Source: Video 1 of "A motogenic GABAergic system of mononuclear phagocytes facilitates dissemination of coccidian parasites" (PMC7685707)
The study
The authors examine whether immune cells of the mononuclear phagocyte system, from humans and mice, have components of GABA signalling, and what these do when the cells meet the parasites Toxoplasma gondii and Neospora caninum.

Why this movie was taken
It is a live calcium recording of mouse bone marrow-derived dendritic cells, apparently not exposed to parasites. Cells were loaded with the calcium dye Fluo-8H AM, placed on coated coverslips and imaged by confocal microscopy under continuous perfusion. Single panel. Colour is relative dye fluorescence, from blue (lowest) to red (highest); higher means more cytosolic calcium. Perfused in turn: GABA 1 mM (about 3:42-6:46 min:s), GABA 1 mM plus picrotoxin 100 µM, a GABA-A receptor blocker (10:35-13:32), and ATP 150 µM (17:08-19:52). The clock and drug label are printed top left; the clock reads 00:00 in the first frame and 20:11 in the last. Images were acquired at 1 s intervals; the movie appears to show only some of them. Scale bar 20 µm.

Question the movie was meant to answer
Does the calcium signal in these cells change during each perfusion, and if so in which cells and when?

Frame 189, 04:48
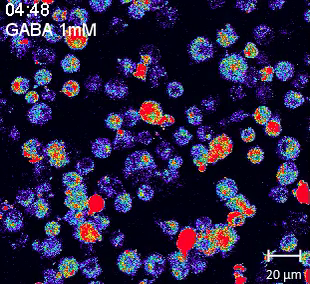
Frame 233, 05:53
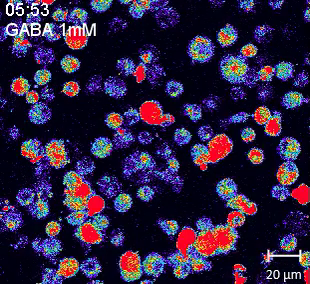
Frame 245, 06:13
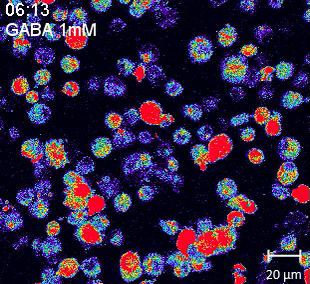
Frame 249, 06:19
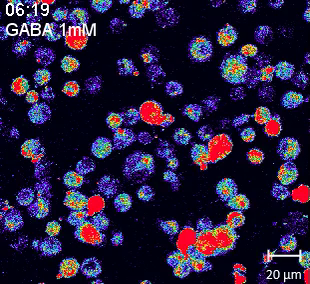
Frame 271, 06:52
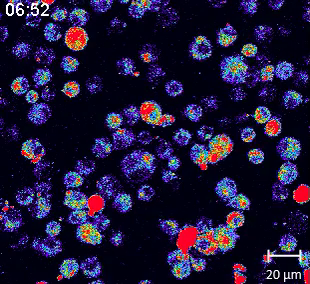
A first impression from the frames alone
The GABA plateau starts about a minute after its label and collapses before the label goes, in the same step in which cells leave the coverslip. The frames show a shared calcium rise starting between 04:41 and 04:48, a plateau, then a fall starting between 06:13 and 06:19 while GABA is still labelled. At least eight cells vanish in that same step. ATP, in contrast, acts within one displayed step of its label. A purely desensitising receptor would not be expected to end its response as neighbouring cells detach. The coincidence suggests that real GABA arrival and removal differ from the label, or that a mechanical disturbance ended or modified the response. Alternatively, the sustained calcium load loosened adhesion and the flow then removed weakly attached cells. The effective GABA exposure may therefore be shorter than labelled.

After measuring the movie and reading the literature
GABA signal ends as cells wash away
In this one recording the immune cells' calcium response to GABA starts about a minute after the GABA label and ends about half a minute before the label does, in the same 6.5-second step in which several cells are swept off the glass, so the label probably does not mark when GABA was really at the cells; the cause was not tested.

What could not be tested comes first: this is one recording, without tracer, vehicle switch or 1 s frames, so the cause of the timing is inferred.

Dendritic cells raise cytosolic calcium during GABA, but not when the label says. In 39 of 69 segmented cells that pass a rise-and-fall test, the shared rise starts at 4:41-4:48, a minute after the label at 3:42, with stragglers to 5:47. The mean climbs until 6:13, so it is not a flat plateau. Then 24 of 39 cells are falling at 6:19 and 36 of 39 at 6:26, against 3 of 39 at 6:13, while the label lasts to about 6:46.

Cells leave the glass in that same step. It holds 14 of the 21 losses detected in the movie; at least 8 distinct objects go by eye, some strong responders, some weak, one a saturated rag. Stricter thresholds keep the peak, the loosest does not. Remaining cells are nudged. Field position and debris size are steady, so it is not a focus or display jump.

My reading is that GABA exposure was shorter than labelled and that its end came with a flow jolt. The picrotoxin pulse supports the first half: a small bump, up in 53 of 61 cells, has its steepest fall at about 12:00, also 1.5 min before its label ends. But that end has no loss or nudge, so jolt and solution removal do not always go together. Start lags also differ: about +65 s for GABA, none with picrotoxin, and slightly before the label for ATP. The published bars disagree with the caption, and with those of Fig 8B the fall follows the end of GABA.

The jolt may instead have ended the response. Cells that moved and cells that did not fell at the same time (11 against 22, p 0.89), but that test is small, and cells near lost cells fell slightly earlier (p 0.049, uncorrected). Flow may also have added to the rise: a loose rag turned, specks increased, and no vehicle switch was made. Desensitisation and calcium-loosened adhesion fit less well.

The paper plots the curve (Fig 8A-C) and, in the passages read, mentions neither loss nor mismatch. The nearest opened paper on the response is PMC5720541; that drug addition moves loosely held cells is known (PMC5541742). What is left is a caution about delivery timing in this recording, not new biology.

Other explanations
1. The jolt itself ended the response with GABA still present (about 15%). For: same step; not excluded. Against: half-fall 6:24.4 in 22 cells that moved under 0.3 px and 6:23.8 in 11 that moved over 0.5 px, p 0.89. With n=11 and interquartile spread of about 3 s each way only a large difference would show, and every cell may feel the flow without moving, so this is weak evidence. A nudge at 17:01-17:14 goes with a rise, though ATP-driven brightening may inflate that nudge.
2. Flow change contributed to the rise (about 12%). For: no vehicle control; the red rag's 6-frame overlap falls to 0.51 at 5:14 against 0.62 earlier (one object); displacement at 4:48 is above baseline median but within its maximum (0.72 against 0.75 px); more floating specks (1.9 against 0.7 per frame); flow raises calcium in HL-60 cells on P-selectin. Against: response reduced from 41% to 9% median under picrotoxin, but that run lacked a jolt; Fig 8I shows a second GABA response after SCS.
3. Calcium load loosened adhesion, steady flow did the rest (about 6%). For: several strong responders are among the losses. Against: weak responders and a saturated rag go in the same step.
4. Desensitisation (about 5%). Against: mean still climbing until 6:13.
5. Focus, splice, display (under 2%): checks.

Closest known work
PMC7685707 (source; passages and Fig 8 opened): same calcium curve; loss and timing mismatch not mentioned in passages read.
PMC5720541 (passages opened; nearest biology): same group, GABA calcium transients in DCs with a peristaltic pump at 0.5 ml/min and repeated GABA pulses. Same response; its figures and video were not viewed, so cell loss there is unknown.
PMC5541742 (passages opened; nearest for the artefact): drug addition moves loosely held cells in calcium imaging; fixed with agarose. Same kind of problem, different cells.
PMC5260098 (passages opened): flow force triggers calcium bursts in adhered HL-60 cells. Flow affects calcium, but upward and through P-selectin.
PMC6436526, PMC6436472, PMC8316187: search abstracts only.
Left as new: only the note that, in this recording, response timing does not match its label and its end coincides with cell loss.

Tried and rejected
Pump stall during the response: a ripple of about 23 s falls from 0.029 to 0.005 of the field mean, but in 2076 weakly changing pixels it is 0.035 against 0.032 at baseline, so not supported. Those pixels themselves drift upward during GABA, so the test is imperfect.
Wash front: no significant gradient in rise or fall in 39 cells.
Fall starting near lost cells: rho 0.32, p 0.049, nearer cells falling slightly earlier (6:22.1 against 6:24.4). This weakly favours a local mechanical effect and goes against my reading; one of several uncorrected tests.
Settling of new cells: most gains are brightening or spreading of existing objects.
Loosest loss threshold: not specific to 6:19.

